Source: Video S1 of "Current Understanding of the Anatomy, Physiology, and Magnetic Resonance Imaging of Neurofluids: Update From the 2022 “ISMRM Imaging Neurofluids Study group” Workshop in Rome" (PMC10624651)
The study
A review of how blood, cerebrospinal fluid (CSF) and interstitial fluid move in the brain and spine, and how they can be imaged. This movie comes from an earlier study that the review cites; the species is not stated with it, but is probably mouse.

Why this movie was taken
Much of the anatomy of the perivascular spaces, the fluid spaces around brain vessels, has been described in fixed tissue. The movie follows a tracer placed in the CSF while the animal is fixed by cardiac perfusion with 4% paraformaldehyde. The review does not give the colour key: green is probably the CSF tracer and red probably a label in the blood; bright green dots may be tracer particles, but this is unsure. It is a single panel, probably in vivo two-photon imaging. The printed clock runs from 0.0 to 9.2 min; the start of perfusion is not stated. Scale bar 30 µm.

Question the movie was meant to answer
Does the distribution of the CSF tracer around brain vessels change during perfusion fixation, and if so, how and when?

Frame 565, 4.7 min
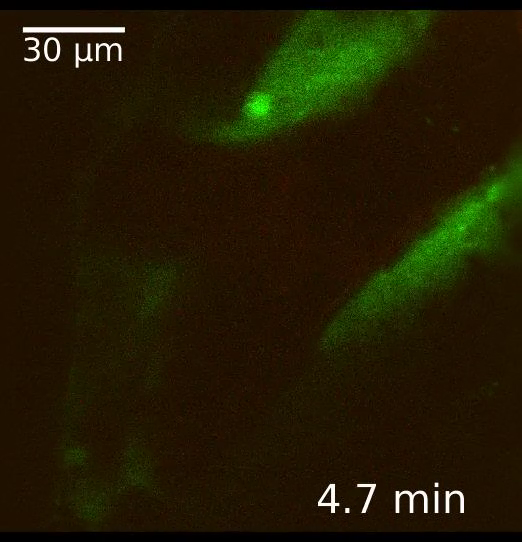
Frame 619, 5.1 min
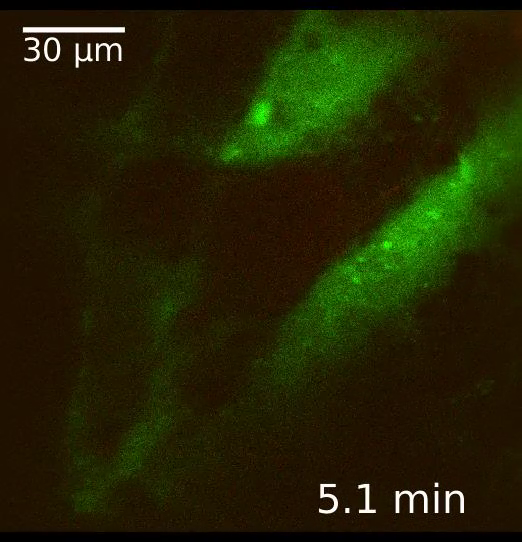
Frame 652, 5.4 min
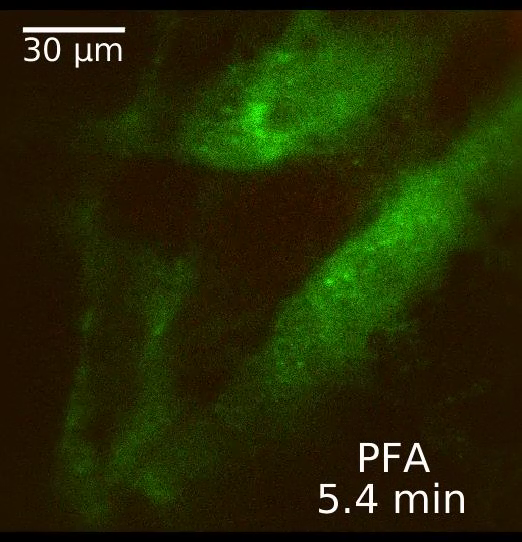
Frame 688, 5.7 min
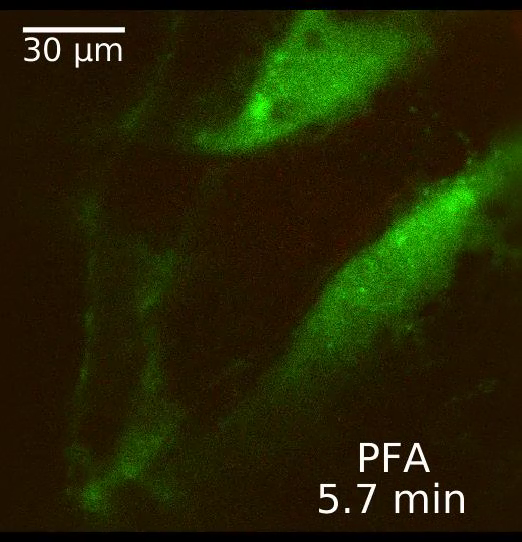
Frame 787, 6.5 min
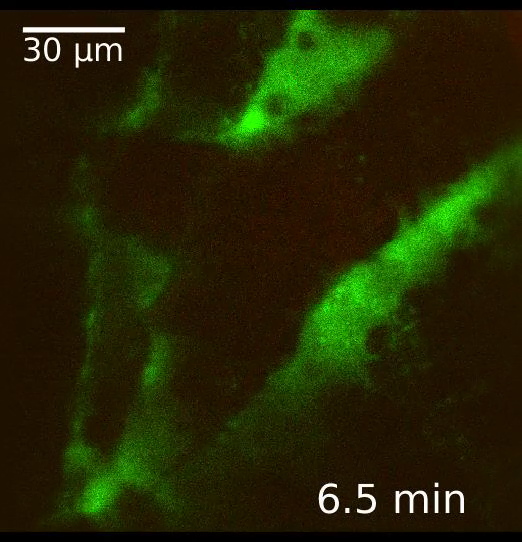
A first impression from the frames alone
Sudden tracer influx appears along the daughter branch before the trunk narrows. Seen: at frame 576 the branch region is nearly empty. By frame 608 tracer has brightened along the crotch side of the lower daughter branch, while the right-flank trunk pool is still slim. By frames 619-640 the trunk pools have moved inward and widened. At about 0.5 s per frame, the branch leads by a few seconds. Earlier notes treated the narrowing as nearly simultaneous. Inference: the event may have travelled from branch to trunk, as a constriction conducted along the wall or a depolarization front crossing the tissue would. A uniform pressure drop should act on all segments together, unless smaller branches give way first. The event also precedes the PFA caption, so the order could help separate a tissue-driven cause from a pump-driven one. Tilting tissue could mimic the order.

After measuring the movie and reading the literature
Branch and trunk change together, not in sequence
Tracer does brighten beside the small branch about 15 s before the fixative caption, but none of 13 branch sites changed before the earliest of 14 trunk sites, so this one movie shows no event travelling from branch to trunk; the cause of the narrowing is untested.

The tests that would settle the cause cannot be run: the movie has no pressure trace, wall label, z-stack or cortical potential, and there is no second movie. What can be tested is the claimed order, and it fails.

The movie follows CSF tracer beside a forked vessel while a probable mouse is perfused with saline and then fixative. The first reader saw tracer brighten along the lower branch before the trunk narrowed, and suggested a constriction or depolarization travelling from branch to trunk.

The brightening is real and begins near frame 600, about 15 s before the PFA caption. The lead is not. With one measure at every site, 0 of 13 branch tiles changed before the earliest of 14 trunk tiles, with two choices of baseline. At later stages of the rise the trunk was ahead. Trunk edges started at frames 600-602 at 5 of 6 sites.

Some measurements went the other way. One strip in the crotch had the earliest start of all the strips, and two branch strips rose about 2 s ahead of the right trunk. Those trunk strips lay partly inside the lumen, which delays them; on the edges themselves the lead disappears. At the looser 10% level 2 of 13 branch tiles came earlier with one baseline, none with the other.

The still frames mislead because by frame 609 the trunk had already lost 9-10 µm of width in both profiles, while its right pool still looked slim: the outer border and tissue were moving inward too. A faint strip in an empty area also catches the eye first.

The vessel then narrowed further and partly reopened in both trunk profiles, at 9 of 10 sites within frames 679-689. Part of the apparent narrowing is blur, since the dark lumen fills with haze. My best explanation, at about 60%, is a short loss of perfusion pressure around the change of solutions. That is inference. The captions last exactly 90 frames each and do not time the pump. A tilt of the tissue, or active constriction, remains possible. A depolarization front at the published 77.5 µm/s would cross the field in about 2 s, so this movie cannot exclude one, but gives no evidence for it.

The review passages read do not mention an order. Mestre 2018, the likely origin, reports the wider collapse, backward flow and tracer entry into the wall. The travelling event should be dropped. The temporary narrowing is of modest interest as a caution about perfusion, in one animal only.

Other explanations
1. Constriction conducted from branch to trunk (about 4%). For: the y=450 strip and the 2 s rate lag. Against: 0 of 13 branch tiles earlier than the earliest trunk tile; if there is any order, the trunk is slightly ahead.

2. Active constriction driven by a depolarization front, with no visible order (about 16%). For: in mice, spreading depolarization is accompanied by transient arteriole constriction (to 75% of baseline) and moves at 77.5 µm/s (PMC8037646). At that speed it would cross this roughly 150 µm field in about 2 s, so the timing neither shows nor excludes it. Against: narrowing here is deeper (to about 22% and 47% of the prior width, a check, though partly blur).

3. Tilt or axial movement as the main cause (about 20%; very likely a contributor). For: landmarks already drift 2-5 px between frames 561 and 597 and match less well later; mean green rises from 25 to 42; the dark lumen fills with haze. Against: opposed movement of landmarks on the two sides, and partial return of the trunk edges.

4. Smaller branches giving way first in a pressure fall: a variant of the best explanation. Not shown. Branch diameter could not be measured before frame 600 because its margins are too faint.

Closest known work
PMC6242982 (Mestre 2018; opened, text and legends only). Same: CSF tracer in a live mouse, PBS then 4% PFA; abnormal retrograde flow, PVS-to-artery area falling from about 1.4 to 0.14, tracer entering the wall, vessel collapsed and folded. Differs: no onset times, branch-to-trunk order or temporary narrowing with reopening in the passages read. What is left is only that temporary narrowing, in one movie and of untested cause; the claimed order is not left as new.

PMC8037646 (opened, selected passages): arteriole constriction during spreading depolarization in mice. Same: transient narrowing. Differs: penetrating arterioles, KCl-triggered, no perfusion fixation.

PMC7375109 (Mestre 2020) could not be opened. PMC9714680 was seen only as a search result.

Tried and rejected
Fixed-strip comparison of branch and trunk: trunk strips lay partly in the lumen, so tiles with the same measure at every site replaced it. Its contrary results are given under the observation.

Branch diameter from one threshold: unusable before frame 600 and after 613.

Cross-correlation for the second left-trunk trace: 16 frames at r=0.93 against 0.91 at zero lag, ambiguous.

Hinge 589 at the lower side of the upper branch (4-SD crossing 603) was set aside as earlier drift. Apex 10% times of 595 and 597 vanished with a later baseline.

Tracking of the dots and of right-hand parenchyma was too weak (scores mostly below 0.65). Repeated frames: none found.

